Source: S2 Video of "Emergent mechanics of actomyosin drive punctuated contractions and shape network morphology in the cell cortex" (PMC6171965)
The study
The authors build a two-dimensional computer model of actin filaments, myosin II motors and cross-linkers in the thin cortex under the cell membrane, and ask how network organisation depends on filament and motor properties. Live imaging of Xenopus laevis embryonic cells provides the biological reference.

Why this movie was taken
It is one of the live recordings that accompany the model, showing both proteins together in the basal cell cortex of dorsal mesoderm at gastrula stages. No drug or genetic perturbation is mentioned. Three panels: left, F-actin (mCherry-life-act, grey); middle, Myo*, active myosin II mini-thick filaments (mNeon-sf9 probe, grey); right, merge with F-actin red and Myo* cyan. The printed clock runs from 00:00 to 06:36, read here as min:s (units are not stated), so about 4 s per frame over 100 frames. The yellow scale bar has no stated length.

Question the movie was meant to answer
How are F-actin and active myosin II distributed in the basal cortex, does either distribution change over time, and how do the two relate in place and timing?

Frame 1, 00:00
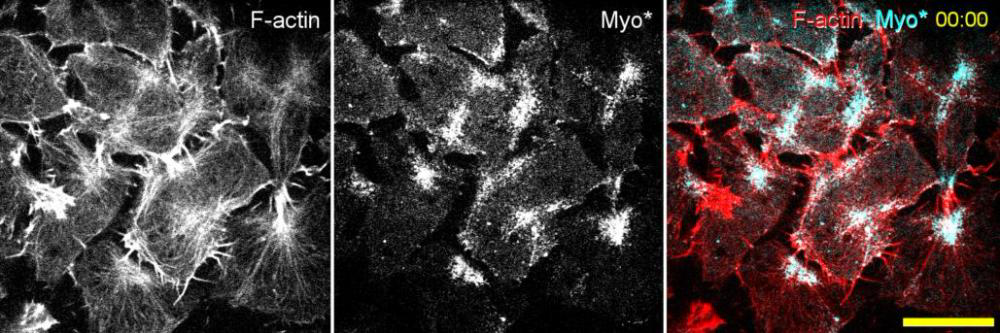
These are dorsal mesoderm cells of a Xenopus gastrula, seen at the basal cortex, the thin actomyosin layer beneath the membrane. Life-act reports F-actin, and the sf9 probe reports myosin II assembled into mini-thick filaments. Those filaments pull on actin of opposing polarity, while cross-linkers spread the force through the network. In other work on these cells, the cortex contracts in transient local pulses as they crawl and intercalate to lengthen the body axis. The movie asks whether that is so here, and whether actin and motor accumulate together.

At the start the motor is already patchy. Myo* is concentrated in dense, irregular clusters, often one or two per cell, over a sparse punctate background. F-actin is far more widespread, forming a mesh across the cells, thick bundles at their margins and spiky protrusions into the gaps between them. Actin cables converge on several Myo* clusters like asters, as expected if motors are gathering filaments, although filaments grown outward from that site could look the same. The overlap is incomplete: one star-shaped actin mass and many marginal bundles carry little Myo*, so dense actin alone does not predict active motor, and these are probably protrusive structures. One frame cannot show whether the clusters are growing, fading or stable.

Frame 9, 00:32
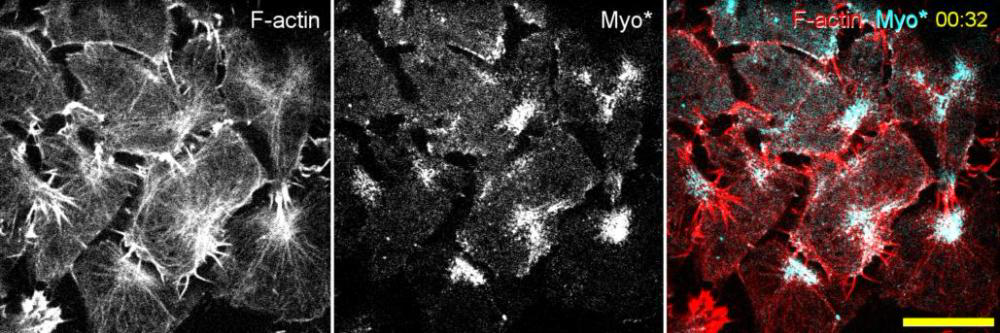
Individual cells are switching myosin on at some cortical sites and off at others within half a minute, so the clusters are transient and not synchronised. In the upper central cell, two Myo* clusters fade over about 20–30 s while the one near the opposite margin draws into a smaller, compact patch. The fading clusters break up largely in place, which suggests that mini-filaments disassemble, probably as local RhoA/ROCK signalling falls and myosin light chain is dephosphorylated. F-actin also thins there, but its mesh remains. The left-central aster is fading too: its Myo* cluster loses about a third of its area.

In the large cell below, Myo* fades along one margin as its inner cluster expands by roughly 40%, and F-actin thickens at that cluster. This fits contraction gathering filaments, though local assembly could contribute. The lower and right-hand asters hold steady, so cluster lifetimes differ.

The star-shaped actin mass is already collapsing into separate spikes, while the Myo* cluster beside it, present from the start, is still gathering motor. Actin can therefore fall locally as motor rises. The actin-rich protrusion at the lower corner spreads outward and still lacks Myo*.

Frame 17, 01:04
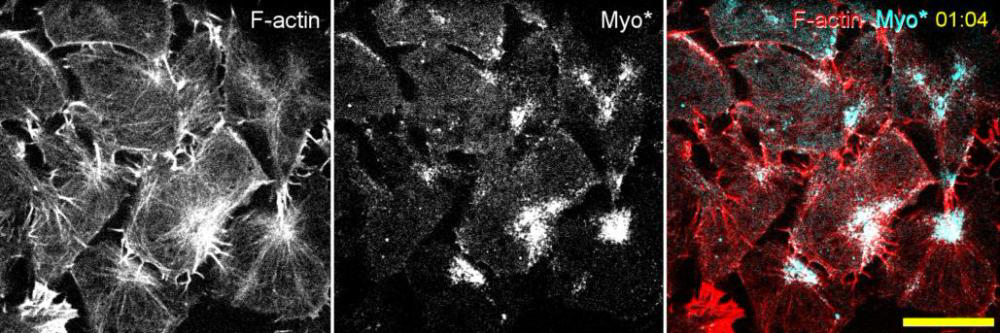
The cell with the star-shaped actin mass has now completed a myosin pulse. The Myo* cluster beside the star, already present at the start, peaks near 00:30, thins and is almost gone by 01:04, so it lasted at least a minute. It dissolves close to where it formed, so mini-filaments probably disassembled rather than moved away. F-actin there falls first, roughly 10 s ahead of the motor, although a few thin, dimmer strands remain after the motor has gone. Losing filaments could leave the motors fewer tracks to hold, although a shared upstream signal could also switch off both proteins.

A cell at the upper left starts contraction in the opposite order of loss: an actin band thickens along its free margin by about 00:45, and only by 01:04 does Myo* begin to line it.

The upper central cell's remaining cluster shrinks, the left-central aster falls to a weak focus, and the branched cluster in the upper right cell thins into separate patches. Meanwhile the large central cell's cluster grows denser and reaches toward one margin, with F-actin still concentrated there. These opposite trends argue against bleaching and for control within each cell. The right-hand aster remains strong, and the lower-corner protrusion stays actin-rich and Myo*-poor.

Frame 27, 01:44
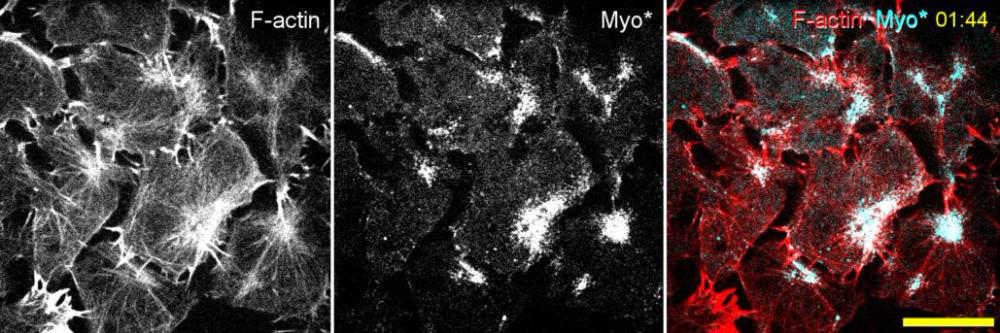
The upper central cell starts a new round of contraction about a minute after losing two of its myosin clusters. Its remaining Myo* cluster grows again, the remnant near its upper corner refills, and a patch assembles along its lower margin, clear by about 01:32. F-actin thickens at each site; at the lower margin it begins gathering soon after 01:04 and stays roughly 20 s ahead of the motor. Its cortex was therefore quiet but still able to respond; renewed RhoA/ROCK signalling probably drives this, with filament assembly responding before enough mini-filaments collect.

The aster in the left-central cell also strengthens in this order. Its actin cables already converge more densely by 01:16–01:24, while Myo* becomes clearly denser only by 01:32. The upper-left cell has now loaded dense Myo* along the whole marginal actin band, so three cells show actin gathering before motor.

Elsewhere, the lower cell's Myo* cluster narrows to a strip and its actin focus weakens, while the right-hand aster cell builds a small second cluster away from its persistent one. The large central cell's cluster persists, so lifetimes range from about a minute to well beyond.

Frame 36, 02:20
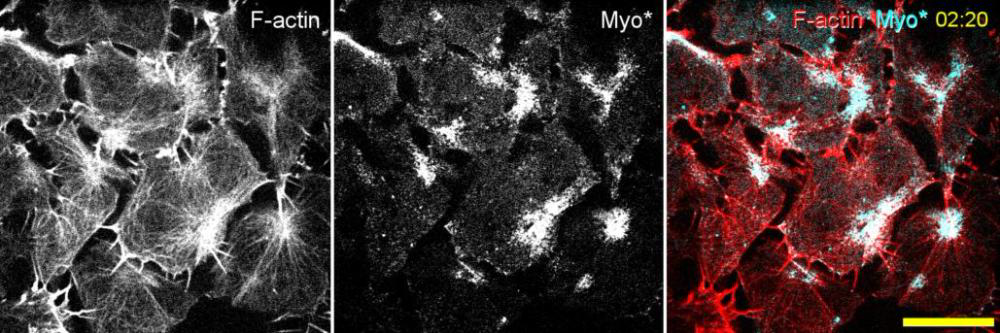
The upper central cell's renewed pulse is now strengthening, while the large central cell's long-lived cluster draws in from its widest extent. At the upper cell's lower margin F-actin has concentrated into a bright focus by 02:16–02:20, having gathered most of its signal by about 02:00; Myo* there is still spreading and growing denser. The motor thus seems to load onto filaments already collected, and may then compact them further. Its opposite-side cluster also enlarges. Across the gap, the left-central aster gains Myo*; shared tension might link the two cells, but the timing may be coincidental.

The large central cell's cluster narrows along the adjacent margin after peaking near 02:00, losing about a tenth of its area, and its F-actin focus dims slightly, yet its core stays dense. The lower cell's strip shrinks to about a third of its area at 01:04, while the upper right cell's patches rejoin into a branched cluster.

The lower-corner protrusion loses dense actin, leaving separate spikes, yet shows little Myo* throughout. Its actin turnover therefore probably does not require a local myosin pulse.

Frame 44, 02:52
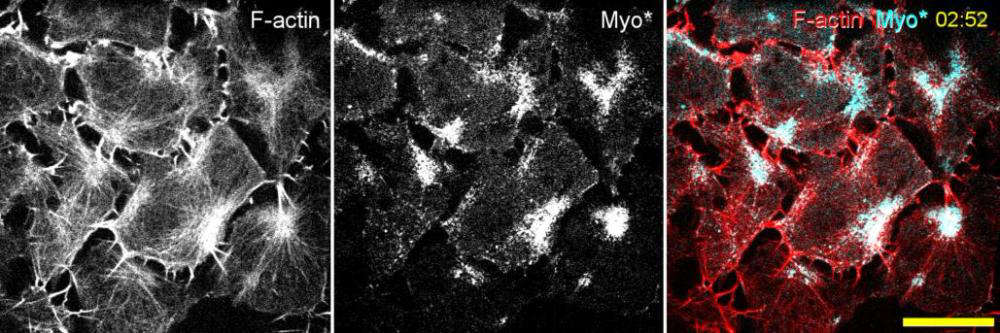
The upper central cell's pulse is ending at one site while its motor persists at another, so even within one cell the clusters are controlled separately. Its large Myo* cluster stays dense until about 02:36, then starts to break into loose puncta in place by 02:52, and the F-actin beside it becomes more diffuse. At the lower margin, the bright actin focus loosens into separate strands, yet Myo* there becomes denser. Actin therefore can decline before the motor; severing, turnover or lost cross-linking could each explain this, and motor activity might promote it.

The large central cell starts new activity at its far and upper margins. Actin bundles are already thickening there by about 02:32, while Myo* forms only a faint streak and scattered puncta by 02:40–02:52, probably because actin assembles first. Its old cluster draws back from the margin but stays dense and actin-rich.

The cell that made the star-shaped actin mass begins a second pulse close to its first site: diffuse actin returns there first, and Myo* follows from about 02:20 after roughly a minute with almost none. The upper right cell's branched cluster also strengthens, and the right-hand aster persists.

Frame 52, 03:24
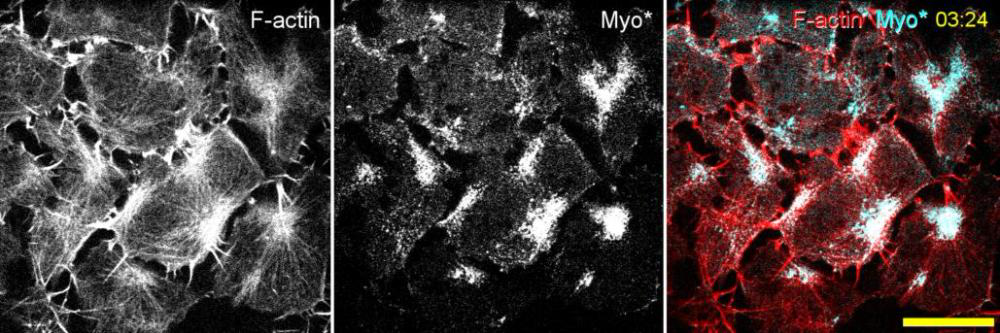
The large central cell now loads active myosin onto actin bundles it had already built. At its far and upper margins, where F-actin was thick by about 02:32, scattered Myo* puncta become clear strips by 03:04 and dense clusters by 03:24. Actin rises ahead of motor by roughly 15–30 s at these two sites, perhaps because formins, activated by RhoA, assemble filaments before enough mini-filaments collect. F-actin keeps brightening as Myo* arrives, so contraction may reinforce the bundles. The cell's older cluster persists alongside them.

The upper central cell relaxes: its large cluster breaks into sparse puncta largely in place, and the lower-margin one, which had outlasted its actin focus, starts to loosen. From about 03:04, a dense actin protrusion of uncertain owner fills the gap between this cell's lower corner and the large cell, with almost no Myo*. This looks like Rac/Arp2/3-driven assembly, possibly favoured by low RhoA activity.

The right-hand aster instead grows: both its Myo* cluster and its actin focus enlarge. The star-mass cell's second Myo* cluster keeps building.

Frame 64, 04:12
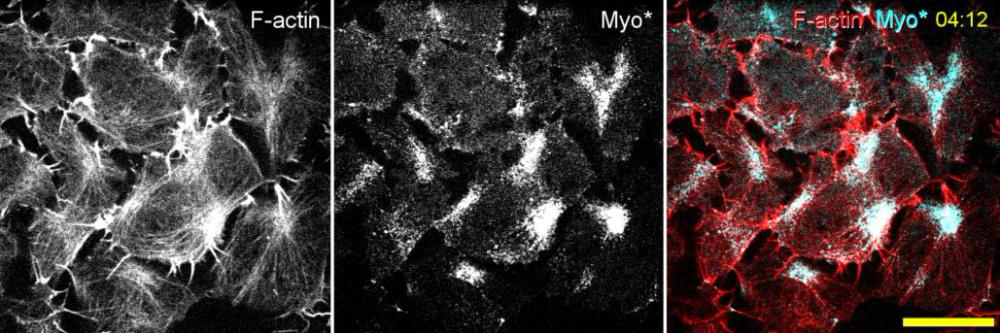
The large central cell now regulates its three contractile sites separately. Its upper-margin Myo* cluster lengthens and becomes denser by 04:04–04:12, although F-actin there is already declining, and its older cluster draws into a compact mass. At the far margin the thick actin bundle loosens into strands from about 03:48, while the Myo* strip has barely begun to thin. A cell-wide signal would hardly do this, so local RhoA control is likely.

The spiky protrusion beside the upper-margin cluster persists with little Myo*. Its base now looks continuous with the large cell's actin. If it is the large cell's, protrusive actin sits directly ahead of a contractile zone.

The left-central aster relaxes: its actin focus loosens after 03:48 and its Myo* thins about 15–20 s behind. The right-hand aster begins the same change from about 03:52, its actin focus shrinking well before its still-dense Myo*. The upper right cell's actin separates into dimmer strands while its branched Myo* cluster only narrows. In all three, motor outlasts dense actin. The lower cell's strip, much reduced at 02:20, has reassembled into a dense cluster, another repeated pulse, and the star-mass cell's second Myo* cluster is broad.

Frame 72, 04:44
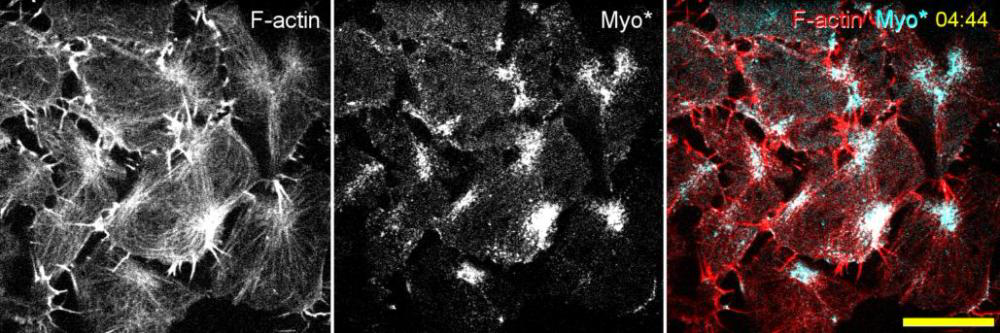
The upper central cell starts another contraction pulse after roughly a minute of quiet, much like its earlier gap, so its cortex cycles between active and relaxed states. F-actin is already gathering into a fan-like focus at its margin facing the upper right cell by about 04:12; Myo* puncta collect there into two dense patches roughly 20 s later, clear by about 04:28–04:32, while a third patch strengthens at its lower margin. Recurrence near earlier sites suggests local RhoA/ROCK excitability.

The right-hand aster, steady until now, weakens markedly. Its dense actin focus opens into separate cables by about 04:28, and its Myo* cluster shrinks by about a third between 04:12 and 04:44 without disappearing, so even this site fluctuates.

The large central cell relaxes at its upper margin: that Myo* cluster breaks into looser puncta from about 04:28 and shrinks in place, whereas its older cluster stays dense and actin-rich. The neighbouring protrusion thins from a dense mass into separate spikes without gaining Myo*, so its actin probably turns over without local contraction.

The upper right cell's branched cluster loses its stem while its two arms keep Myo*, and actin gathers around those arms, so parts of one cluster are controlled separately.

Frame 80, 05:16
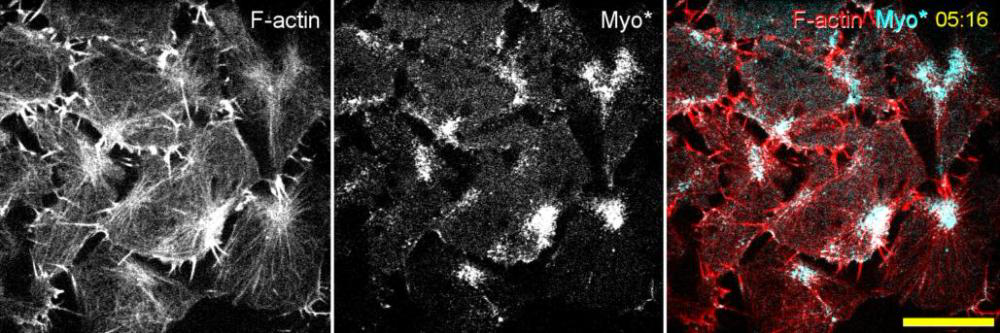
The large central cell ends two contraction pulses while keeping a third, so its contractility narrows to one site. At its upper margin, Myo* thins by about 04:56 and is down to sparse puncta by 05:16, roughly two minutes after it became conspicuous. The far-margin strip fades over the same interval, and F-actin bundles at both sites loosen but do not vanish. The older cluster persists, with scattered Myo* still lining the adjacent lower margin, which argues against cell-wide shutdown.

The upper central cell strengthens its lower-margin pulse: F-actin cables have largely converged there by about 04:50, and Myo* grows denser mainly after 05:04, consistent with motors loading onto gathered filaments. At its margin facing the upper right cell, the actin fan fades while Myo* largely remains, another case of motor outlasting dense actin. Across the gap, the left-central aster regains dense actin with little change in Myo*.

The right-hand aster recovers in the same order: its actin focus has regained much of its density by 05:16, while its Myo* cluster has only begun to enlarge. The left cell bordering the gap also thickens its lower margin with F-actin, on which Myo* is just appearing.

The upper right cell's Myo* stem stays faint.

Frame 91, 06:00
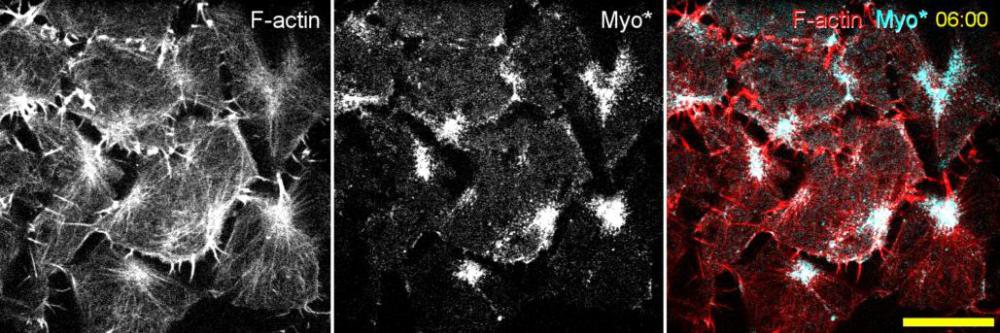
The large central cell's longest-lived contraction site is now weakening while several neighbours strengthen theirs, so even this persistent cluster is not fixed. Its dense Myo* core holds until about 05:36, then loses roughly a third of its area by 06:00 while loose puncta spread around it. The F-actin focus opens into separate strands over the same period, with no clear leader. Mini-filament disassembly and loss of cross-linking could both contribute.

The left cell bordering the gap makes the largest gain. F-actin along its lower margin, already thickening at 05:16, peaks by about 05:36, and Myo* loads onto it into a dense band by 06:00, again after the actin.

The right-hand aster completes its recovery: its actin focus is dense again by about 05:36, and its Myo* fills in and broadens by 06:00, so the site weakened without shutting off. Two thick spikes ahead of that focus draw into one Myo*-poor bundle, placing probable protrusive actin beside a contractile zone.

The left-central aster gains Myo* after its actin had recovered at 05:16. The lower cell's cluster and actin focus condense together. The upper central cell keeps its lower-margin cluster, while Myo* at the margin facing the upper right cell narrows to a thin strip. The upper right cell's stem refills.

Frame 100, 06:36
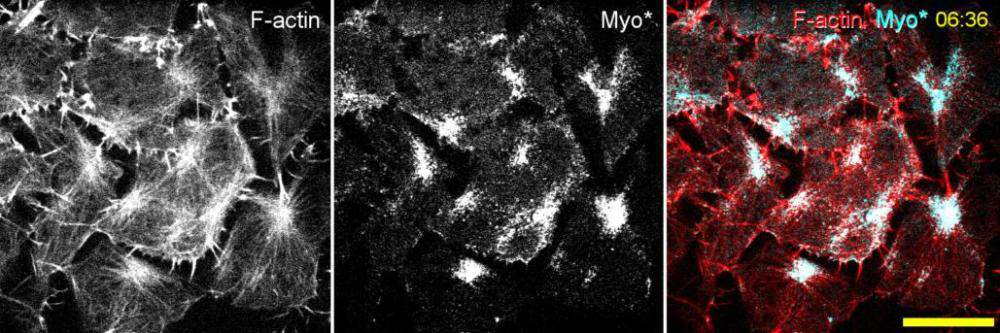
The large central cell is restarting contraction at its two former marginal sites as its oldest one disperses. A small Myo* patch appears within the footprint of the upper-margin cluster that had faded by 05:16, visible by 06:00–06:12, and becomes a dense cluster by 06:36. F-actin is already gathering into a small knot there before 06:00 and stays about 10 s ahead of the motor. At the far margin, Myo* refills the place where its strip had stood, on an actin aster already present at 06:00. Recurrence at both sites after little more than a minute suggests that some local activator or scaffold remains. The old cluster loosens into scattered puncta spread along the margin, probably mini-filament disassembly plus new assembly nearby.

The upper central cell regains some Myo* and an actin fan at the margin facing the upper right cell. Its lower-margin actin focus opens into strands while Myo* stays dense.

By the end, then, contractile foci pair both proteins, and actin usually changes first: across the whole recording local Myo* follows local F-actin by roughly 10–20 s. In other systems, pulses of active RhoA drive F-actin assembly and myosin recruitment, then end by F-actin-dependent inhibition of RhoA (PMC9000090). Such feedback could explain these pulses, but the movie cannot test it.

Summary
Dorsal mesoderm cells keep a widespread F-actin mesh in their basal cortex and assemble active myosin at a few sites within it. F-actin usually gathers first, Myo* loads onto it some 10–20 s later, and actin then loosens before the motor disperses, leaving the mesh to be reused. At 00:00 several cells already hold Myo* clusters. The upper central cell loses two by 00:32, renews activity by 01:44, relaxes between about 02:40 and 04:00 and contracts again by 04:44. The large central cell builds a dense inner focus by 01:44 and adds two marginal sites by 03:24, which fade by 05:16 and refill in the same places by 06:36, while its inner focus disperses from about 05:40. The right-hand aster keeps Myo* throughout but shrinks by over 40% around 04:50 and recovers by 06:00. Because sites rise and fall independently, even within one cell, control is probably local, perhaps through RhoA/ROCK. Actin-rich protrusions form and thin beside these foci with little Myo*, as at the lower corner at 01:44.

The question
The movie answers most of this. It clearly shows that F-actin is widespread, with bundles, asters and protrusions, whereas Myo* is confined mostly to dense clusters (00:00, 01:44). Both change over tens of seconds to minutes, asynchronously between cells (01:44, 03:24, 04:44, 06:36). They rise and fall together at contractile foci, but myosin-poor protrusions show that dense actin alone does not predict motor. In time, actin leads: at all fifteen sites measured, Myo* matched F-actin best when delayed by 4–24 s, and the typical delay across the field was 12 s. Moving cell edges show only about 4 s between the two signals, so imaging order cannot explain most of it. Single rises or falls vary, and some show no clear leader. Order does not show cause: actin may recruit motor, or one upstream signal may drive both at different speeds.

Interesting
1. Contractions recur near earlier sites after about a minute or more of quiet: in the upper central cell, at both margins of the large central cell (05:16 to 06:36) and in the star-mass cell (01:04 to 02:52). The cortex may retain local activators or scaffolds. Confidence is moderate: several sites, but few cycles each. Longer recordings with a RhoA-activity sensor could test whether sites recur more than chance predicts.

2. The right-hand aster fluctuates without switching off, while the star-shaped actin site's first cluster vanished within about a minute. Long-lived foci may have steadier RhoA input, or pulse without falling below the level needed to hold mini-filaments. The difference is clear, its cause unknown. Photobleaching myosin light chain would measure turnover, and acute ROCK inhibition would test dependence on signalling.

3. Myosin-poor protrusions sit beside contractile foci, as at 03:24 and 06:00. Rac and RhoA may divide the cortex into adjoining zones. Confidence is low, since one protrusion's owner was uncertain. Mosaic labelling would assign protrusions to cells; paired Rac/RhoA sensors and local photoactivation of Rac would test the idea.

